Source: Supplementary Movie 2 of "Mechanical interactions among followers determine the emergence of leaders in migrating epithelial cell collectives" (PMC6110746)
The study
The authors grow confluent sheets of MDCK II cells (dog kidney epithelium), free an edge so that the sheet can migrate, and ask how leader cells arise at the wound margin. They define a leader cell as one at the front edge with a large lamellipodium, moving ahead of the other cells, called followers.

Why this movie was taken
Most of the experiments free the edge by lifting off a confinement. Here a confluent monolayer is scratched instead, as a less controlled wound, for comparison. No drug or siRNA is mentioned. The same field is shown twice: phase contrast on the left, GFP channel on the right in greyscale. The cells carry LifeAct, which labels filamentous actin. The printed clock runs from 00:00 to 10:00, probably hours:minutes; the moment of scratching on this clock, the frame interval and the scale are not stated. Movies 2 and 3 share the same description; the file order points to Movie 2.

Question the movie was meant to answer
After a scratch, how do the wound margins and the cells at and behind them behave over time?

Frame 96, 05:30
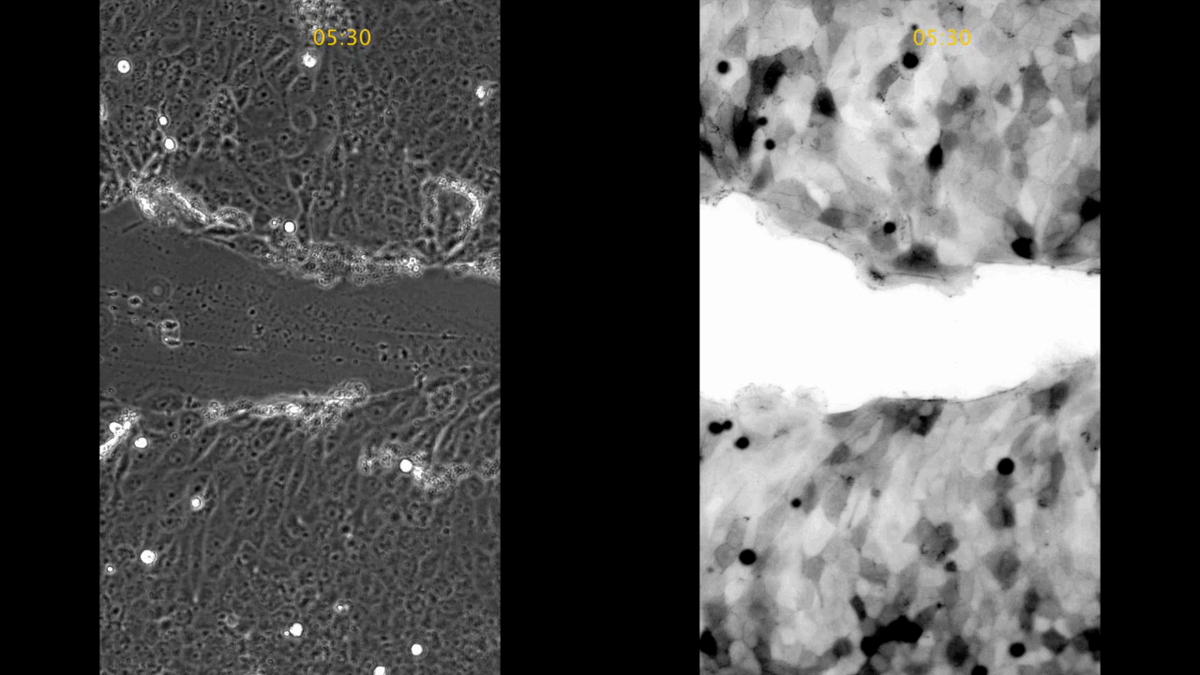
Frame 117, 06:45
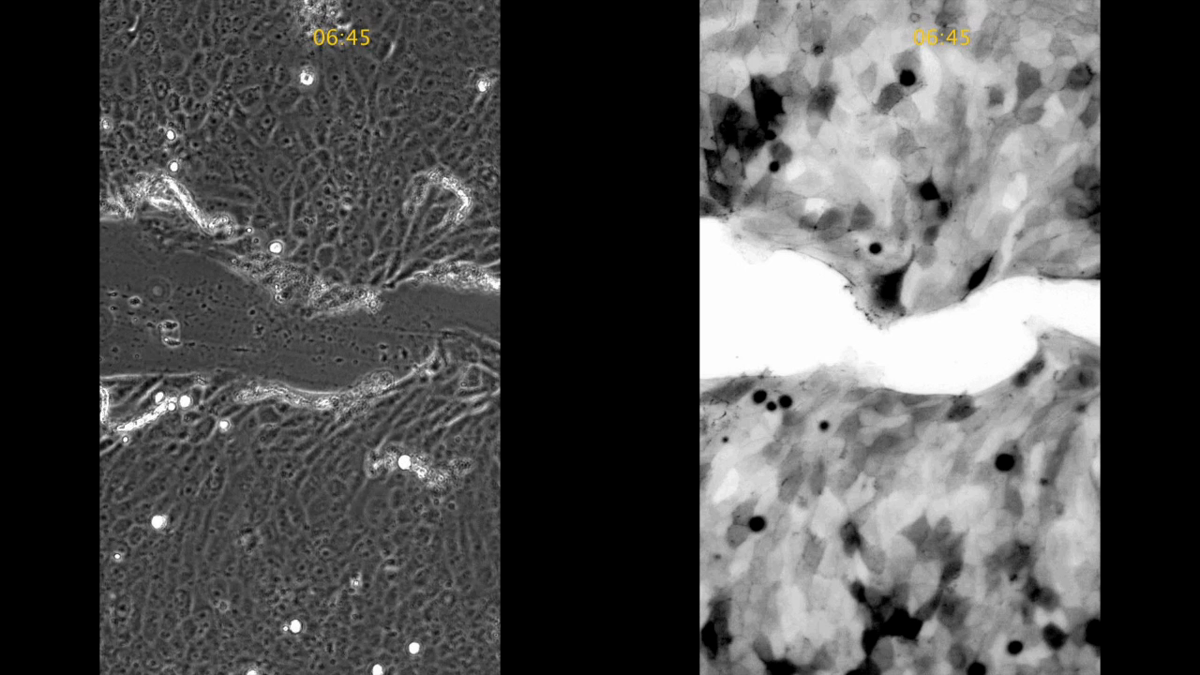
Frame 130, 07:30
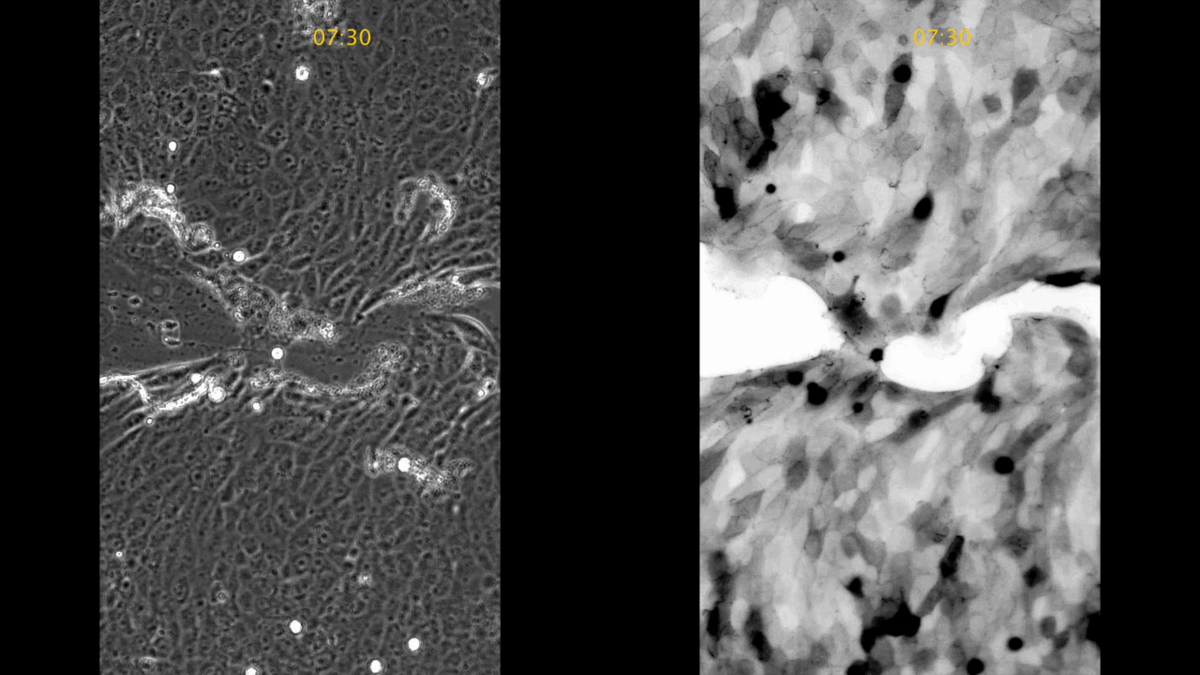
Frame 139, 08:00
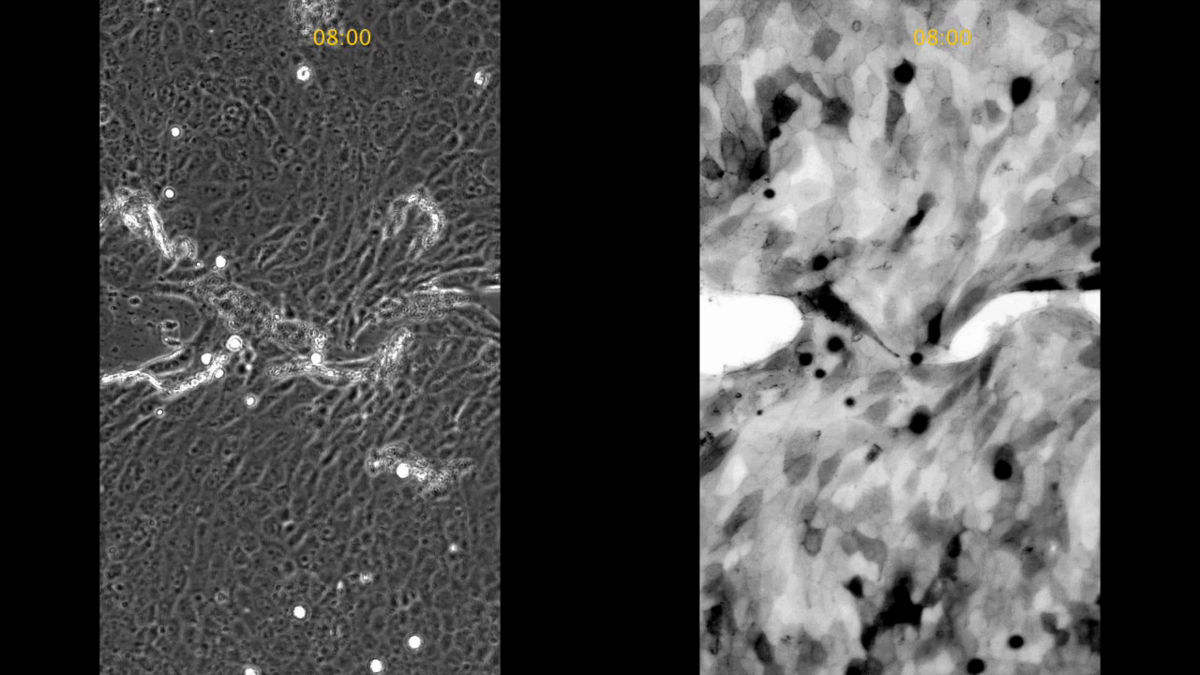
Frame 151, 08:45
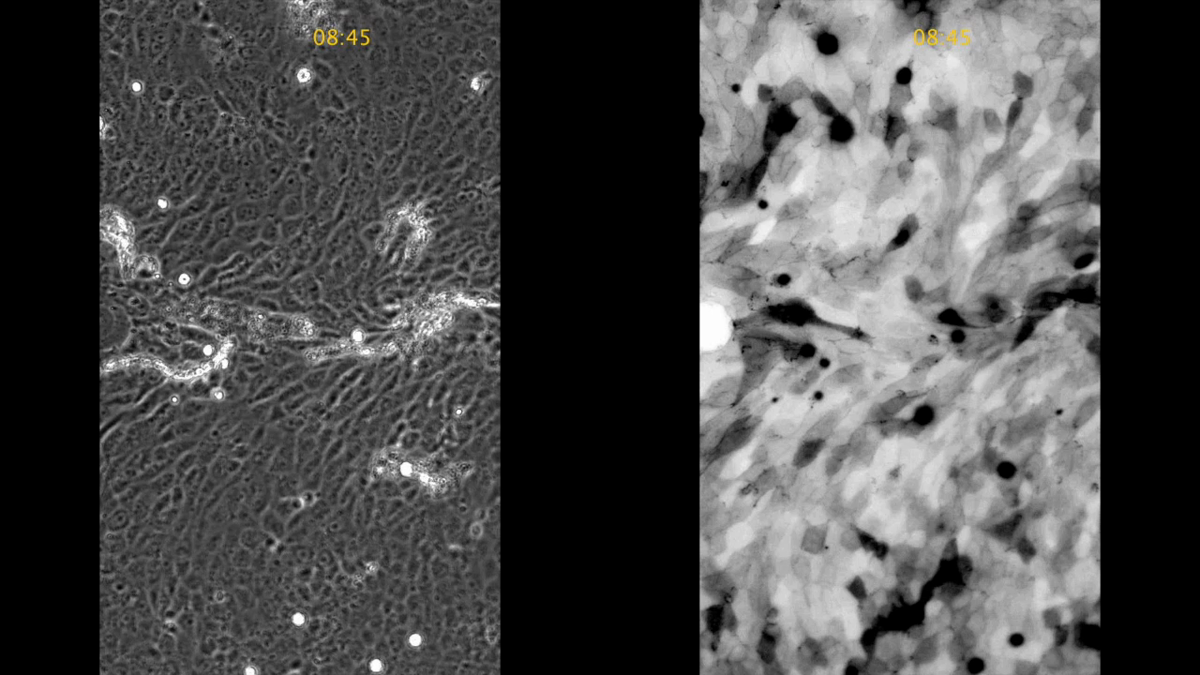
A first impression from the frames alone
Both sheets veer to the same hand as they approach, giving a point-symmetric shear. Seen: the upper leader and a rounded body behind it drift steadily one way along the gap (clearest 06:45–08:45), while rounded bodies riding on the lower margin drift the opposite way until about 08:00. The damaged loop on the upper sheet drifts with the upper cells. Followers on both sides share one oblique axis. Inference: facing the wound, each sheet deviates toward its own right-hand side as displayed, so the two are related by a half-turn rather than mirrored. The notes record opposite sliding but not this shared handedness. An intrinsic chiral bias, known from some confluent or patterned cell layers, would produce it; so would chance, uneven wound shape or flows entering from outside the field. Grooves left by the scratch could set an axis but would not by themselves set opposite directions. The lower finger spreads partly against the trend, so the shear is not uniform.

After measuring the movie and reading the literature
Two healing cell sheets slide opposite ways late
In one of two scratch wounds, the two advancing cell sheets slid in opposite directions along the gap for about three hours around first contact, but the other scratch did not show this and its upper sheet veered to the opposite hand, so a built-in left-right bias of the cells is not supported.

Limits first. The slide is seen in 1 of 2 scratch wounds, and neither its cause nor a chiral bias could be tested by perturbation or in many wounds.

When a scratched MDCK sheet heals, cells should mainly advance into the gap. In Movie 2 they also slip along it, as the first reader saw. Between 5:30 and 8:45 cells nearest the upper margin moved about 67-79 pixels to display left and those at the lower margin 53-68 pixels to display right, in both channels, fading with depth. Gap debris stays still, and the method recovers a known opposite shear. Facing the wound, each sheet veered to its own right, also along the local margin. Individual tracks are less uniform: 2 of 4 upper bodies go clearly left, 2 of 5 lower bodies clearly right, and one lower body, about 150 pixels behind the margin, goes left.

A shared handedness of the cells is not supported. In Movie 3 the upper sheet veers steadily to its own left while the lower one is weak and mixed. Of six release panels, two went left, one right and three were near zero, by a rough measurement with three panels drug treated. Within Movie 2 the upper sheet went to its own left before 5:30. That early veer is weak in image axes, partly a result of margin tilt, and clear only at 4:30-5:30. A weak bias could still hide in so few wounds.

I favour flow guided by leaders and open space, as an inference (about 60%). The upper leader, left of centre, and a lower outgrowth at the right split the gap into two pockets, and each sheet streams toward its own side. Some results go against this: upper cells move together, rather than converging on a leader, at 4:30-5:30 and 7:00-8:45, and a deeper upper band keeps drifting until 9:30, after closure. Inflow from outside the crop cannot be tested. Visible contact came at 6:45-7:15, after the slide began, so contact probably did not start it. The shared oblique axis appears only from about 7:15; whether it leads or follows motion in the upper sheet is unresolved.

The paper uses the scratch only for phases of leader emergence; its text, Supplementary Figure 2 and review file do not mention the slide. Leader-guided MDCK fingers and control by gap shape are known. What is left is a description of one wound, and I score it low.

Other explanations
1. Intrinsic chiral bias (about 5%). For: both Movie 2 margins same-handed for 3.25 h in all four blocks; 1 of 6 release panels goes right. Against: Movie 3 upper margin has the opposite sign throughout its active phase; 2 of 6 release panels go left and 3 are near zero; Movie 2 upper sheet was left-going before 5:30, weakly except at 4:30-5:30. The needed test, many wounds with verified handedness and an actin or myosin perturbation scored for sign, cannot be run here. Movie 3's file and Supplementary Figure 2a have the same orientation, but Movie 2 could not be checked.
2. Coupling between sheets on contact (about 10% as main cause). For: strongest deep upper drift follows contact. Against: opposite drift starts about 5:30, contact 6:45-7:15.
3. Inflow from outside the crop, or wedge geometry (about 15%). For: upper leftward motion first appears at the right image edge; margins tilt in opposite senses (upper +5 to +15 deg, lower -2 to -9). Against: the sign also holds along the local margin. Inflow is untestable.
4. Stage drift or channel artefact (under 1%): checks.
5. Scratch grooves: supply an axis but no sign; shallow grooves do not match a 28-38 deg axis. Unlikely.
Remaining probability is unassigned.

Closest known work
Nearest opened: PMC3591275 (passages): MDCK border fingers guided by leaders, reproduced by a model of stochastic, neighbour-aligning cells. Same: cells and finger guidance without needing chirality. Differs: the passages read do not treat two facing sheets. What is left as new is only the description of one transient counter-slide.
PMC4510701 (opened, a check, passages): gap curvature governs edge motion by crawling and purse string, with tangential forces in concave parts. Differs: no handed slide of two margins in what I read.
PMC9276766 (opened, a check, one passage): colliding monolayers displace their boundary under size or density mismatch. Differs: boundary displacement rather than sliding along it in what I read.
Not opened, abstracts only: PMC7075903, velocity correlations over ten or more cell sizes and swirl-like patterns; PMC9585451, PMC10942803, PMC6190404, cell chirality on micropatterns in endothelial and muscle cells.

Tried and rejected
Stage drift and channel artefact rejected. Flow failure at shear rejected. Margin tilt as sole source of the late sign rejected, but tilt does contribute to the early left veer. Contact as trigger disfavoured by timing. My earlier wording that sideways motion precedes turning of the upper cell axis is withdrawn: coherence is 0.02-0.03 at 5:45-6:30, so the order is not resolved. A lag autocorrelation of x drift (24 px) used fixed bands partly in the gap and was not used. Tracks of a and b merge before 6:00, c has jumps, and upper tracks are unreliable early; only later stretches are quoted. Seven literature searches (36 include repeats on chirality) found no paper on handed counter-sliding of two scratch margins; the index covers titles and abstracts only.

